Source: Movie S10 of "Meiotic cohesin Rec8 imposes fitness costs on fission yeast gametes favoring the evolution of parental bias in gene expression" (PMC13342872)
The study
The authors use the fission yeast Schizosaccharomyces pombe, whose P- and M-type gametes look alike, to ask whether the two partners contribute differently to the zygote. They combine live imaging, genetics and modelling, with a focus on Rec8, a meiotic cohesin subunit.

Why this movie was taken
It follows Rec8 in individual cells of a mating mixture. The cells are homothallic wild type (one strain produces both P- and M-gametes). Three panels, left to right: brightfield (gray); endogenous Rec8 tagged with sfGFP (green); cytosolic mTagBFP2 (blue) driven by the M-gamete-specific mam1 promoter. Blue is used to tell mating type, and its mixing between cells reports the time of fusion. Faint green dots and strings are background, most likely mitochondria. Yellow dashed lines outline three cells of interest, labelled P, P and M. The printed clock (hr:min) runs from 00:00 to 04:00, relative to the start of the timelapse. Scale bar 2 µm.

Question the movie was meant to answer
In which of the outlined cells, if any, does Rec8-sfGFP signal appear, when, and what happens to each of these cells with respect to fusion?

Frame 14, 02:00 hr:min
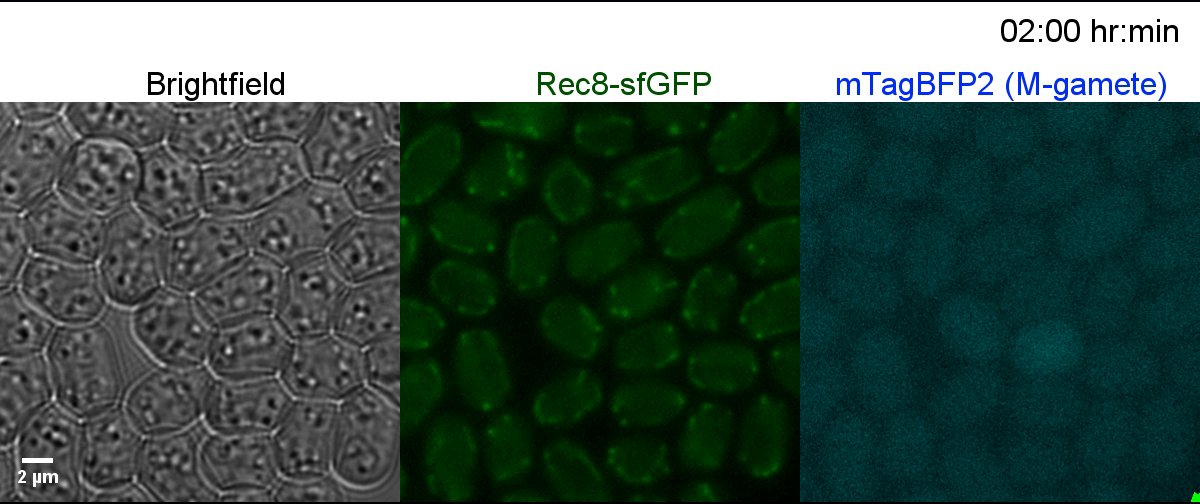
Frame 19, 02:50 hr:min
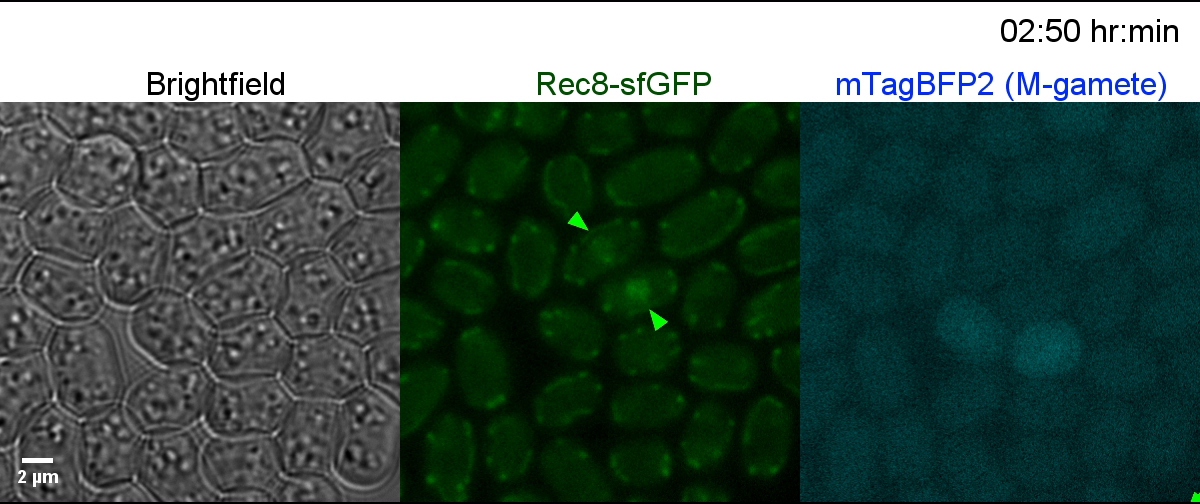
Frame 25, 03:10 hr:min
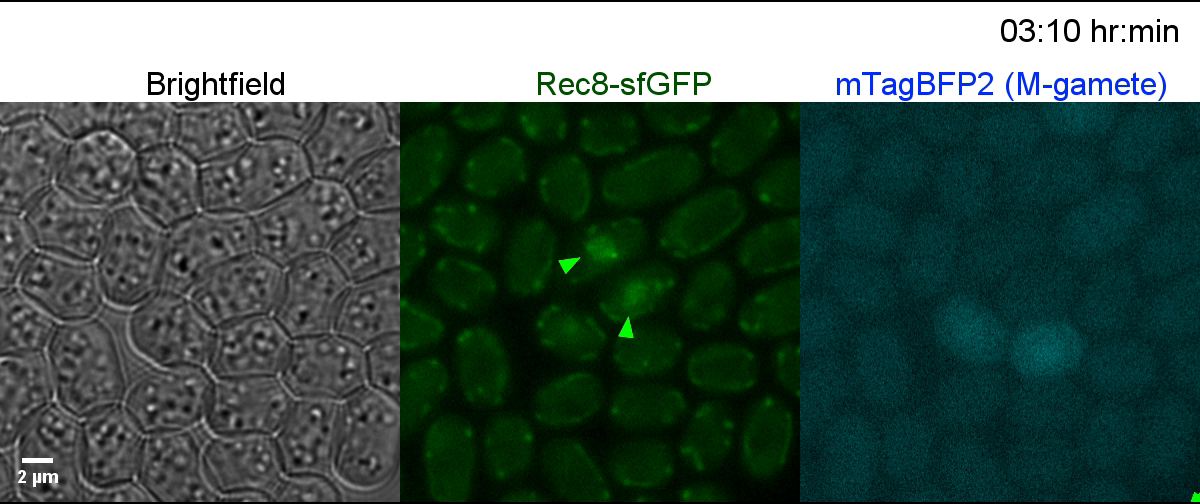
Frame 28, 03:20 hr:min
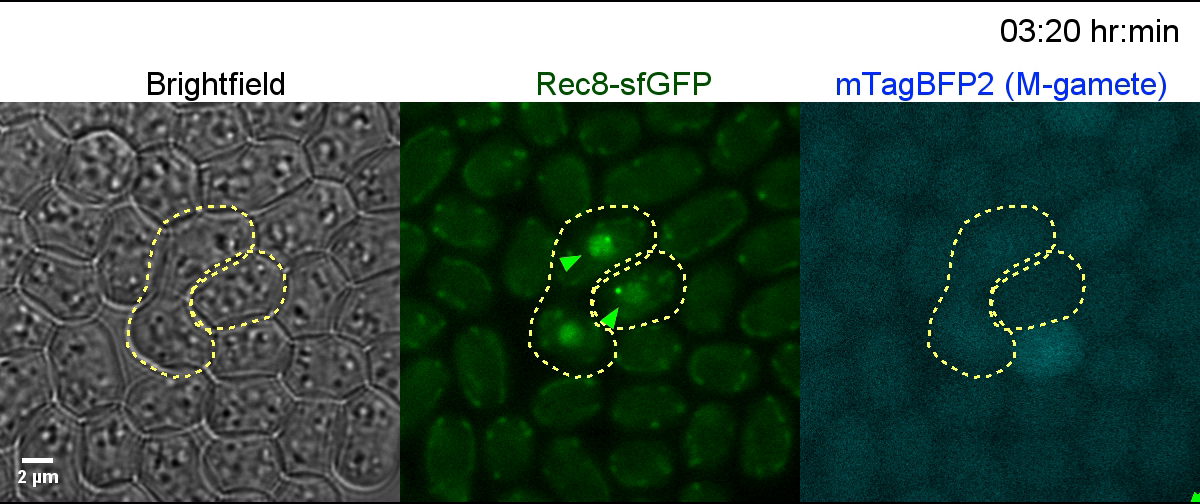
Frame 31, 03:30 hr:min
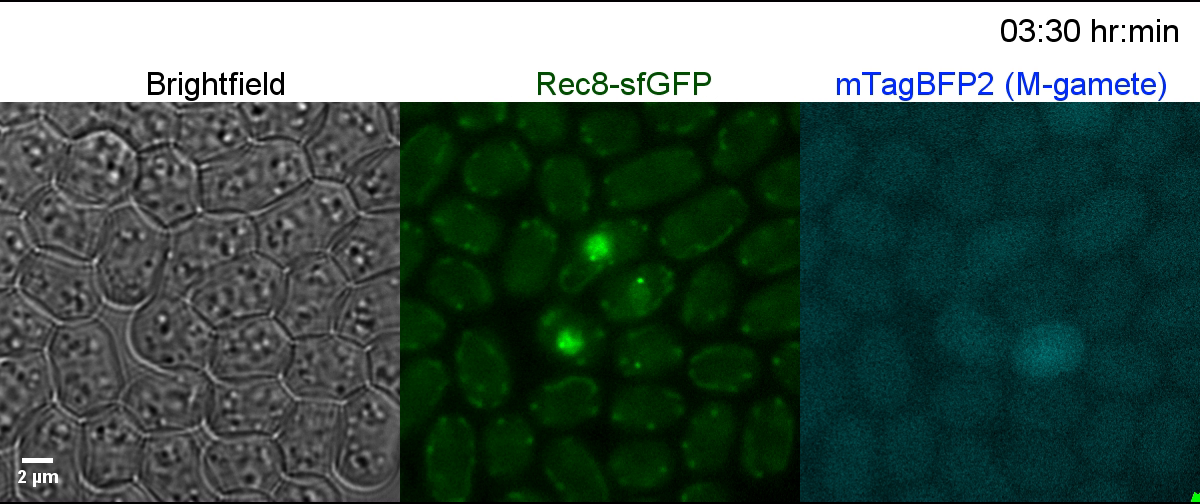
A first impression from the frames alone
The P cell that starts Rec8 later overtakes the earlier one just before it fuses. Seen: at 02:50 the lower P nucleus is clearer than the upper one. By 03:10 the upper P nucleus is brighter and granular while the lower one looks soft and no brighter. The upper cell shows mTagBFP2 gain only at 03:20. Inference: engagement with a partner may add a local boost, for example concentrated pheromone signalling at the contact, on top of basal P expression. Alternatives are a focus shift in the lower cell, or a very small early pore that lets a little M factor through before bulk mixing.

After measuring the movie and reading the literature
Losing mating cell stalls; winner keeps rising
In the single filmed contest between two yeast cells for one mate, the cell that switched on the meiotic protein Rec8 first stopped gaining it shortly before its rival fused, while the rival kept rising with no detectable pre-fusion boost.

What could not be tested comes first: no z-stacks, nuclear marker, transcription readout or second measurable competition were available. Everything below on overtaking rests on one winner and one loser.

Two P gametes sit beside one M gamete and both switch on the meiotic cohesin Rec8. The first reader saw the late upper P cell overtake the early lower one just before fusing, and proposed a local boost from engagement.

The window has three real time points. Nuclear Rec8 above a local ring, 02:30 to 03:30, is 5, 10, 21, 38, 48, 100, 137 in the upper cell and 8, 18, 42, 52, 41, 45, 34 in the lower. The lower cell's lead at 02:50 is clear. At 03:10 the upper cell is ahead in 4 of 4 apertures, but by only 0.6 to 2.7 times the noise from 17 neighbouring cells. At 03:20 the difference is large, yet blue has then moved from M to the upper cell, so fusion has happened.

The winner shows no detectable bend before fusion. The evidence leans slightly the other way (curvature z 1.2 to 1.5), and an excess below about 8 to 11 grey levels would be missed, so a modest boost stays possible. The firmer change is in the loser: it rose at least as fast at first, then gained nothing from 02:50 to 03:10 overall while the winner gained 23 to 30, and it stayed flat to 04:00. A focus shift may have deepened the 03:10 dip but hardly explains an hour's plateau. Blue gives no sign of an earlier pore, though Rec8 in the M nucleus at 03:10 leaves one just before that frame open; the published M onset is also near fusion.

Asynchronous onset, a roughly linear rise and strong production after fusion are the authors' own description, and one S1 pair agrees. The paper reports that both competitors express Rec8 but I found no winner-loser rates. Fig. 3A, apparently a second event, counts against overtaking: its loser is dimmer from -30 min.

The boost reading is not supported, though not excluded; calling the lower cell unengaged also conflicts with the legend. What is left is a loser's stall in one cell. Proximal M-factor action offers a possible cause, untested. Tracking many losers at short intervals, with z-stacks and a nuclear marker, would show whether the slope breaks before or after the rival fuses.

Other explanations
1. Contact-enhanced boost in the winner (first reader), about 20%. For: upper gained 23-30 while lower gained none from 02:50 to 03:10 (z about 5), and the quadratic term leans positive (z 1.2-1.5); proximal M-factor action is known. Against: no significant bend, and the winner's slope is not above the loser's early slope (1.14 vs 1.56 units/min). The legend says all three cells engage in mating, so 'unengaged' is not established.
2. Small pore before 03:10, about 8%. For: M-nucleus Rec8 first appears at 03:10 (21), compatible with a leak or with the published M onset near fusion (Fig. 1C). Against: upper-P blue gain is 0.0 at 03:10 (SD 0.56; later gain about 6). A pore opening just before the frame is not excluded.
3. Focus shift in the lower cell, about 35% as a contributor to the 03:10 dip (52 to 41) and so to the crossing; about 10% as the whole story. Against: plateau persists to 04:00, ring stays 46-51. No z-stack to settle it.
4. Scaling or saturation: not up to 03:10 (nuclear maxima 111, 167); later winner values are lower bounds. Bleaching should affect both P cells alike; the rising winner speaks against it.
5. Loser limited by its own programme (ordinary cell-to-cell variation), about 30% as the reason for the stall; untested.

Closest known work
PMC13342872 (opened; the source) is nearest: same event, same pre-fusion rise. Left as new: only the time course of one loser against its winner.
PMC3713066 (opened, passages): proximal M-factor action on P cells is needed for fusion; does not measure Rec8 or competition.
PMC7815208 (opened, passages): Mei3/Mei2 block mating in zygotes after fusion; acts in the zygote, whereas the loser here slows by 03:00-03:10, before mixing.
PMC13144348 and PMC1693924 (not opened, abstract openings only): local MAPK scaffold; pheromone-induced transcription.

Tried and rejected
Automatic outline filling failed; hand polygons used. The moving-maximum nuclear finder catches mitochondrial dots before Rec8 appears, so fixed positions, rings and neighbour cells replaced it. S1A time-0 P value is contaminated by an arrowhead and dropped. S5 was scanned by eye for a second loser, none clear, not quantified; S2 only viewed. I considered Fig. 3A being S10 rotated; its -30 min pattern (bright dot in winner, faint loser) differs from S10 at 02:50, so I treat it as another event, an inference. My earlier wording 'steady, no boost' was too strong: a check shows the limited sensitivity.

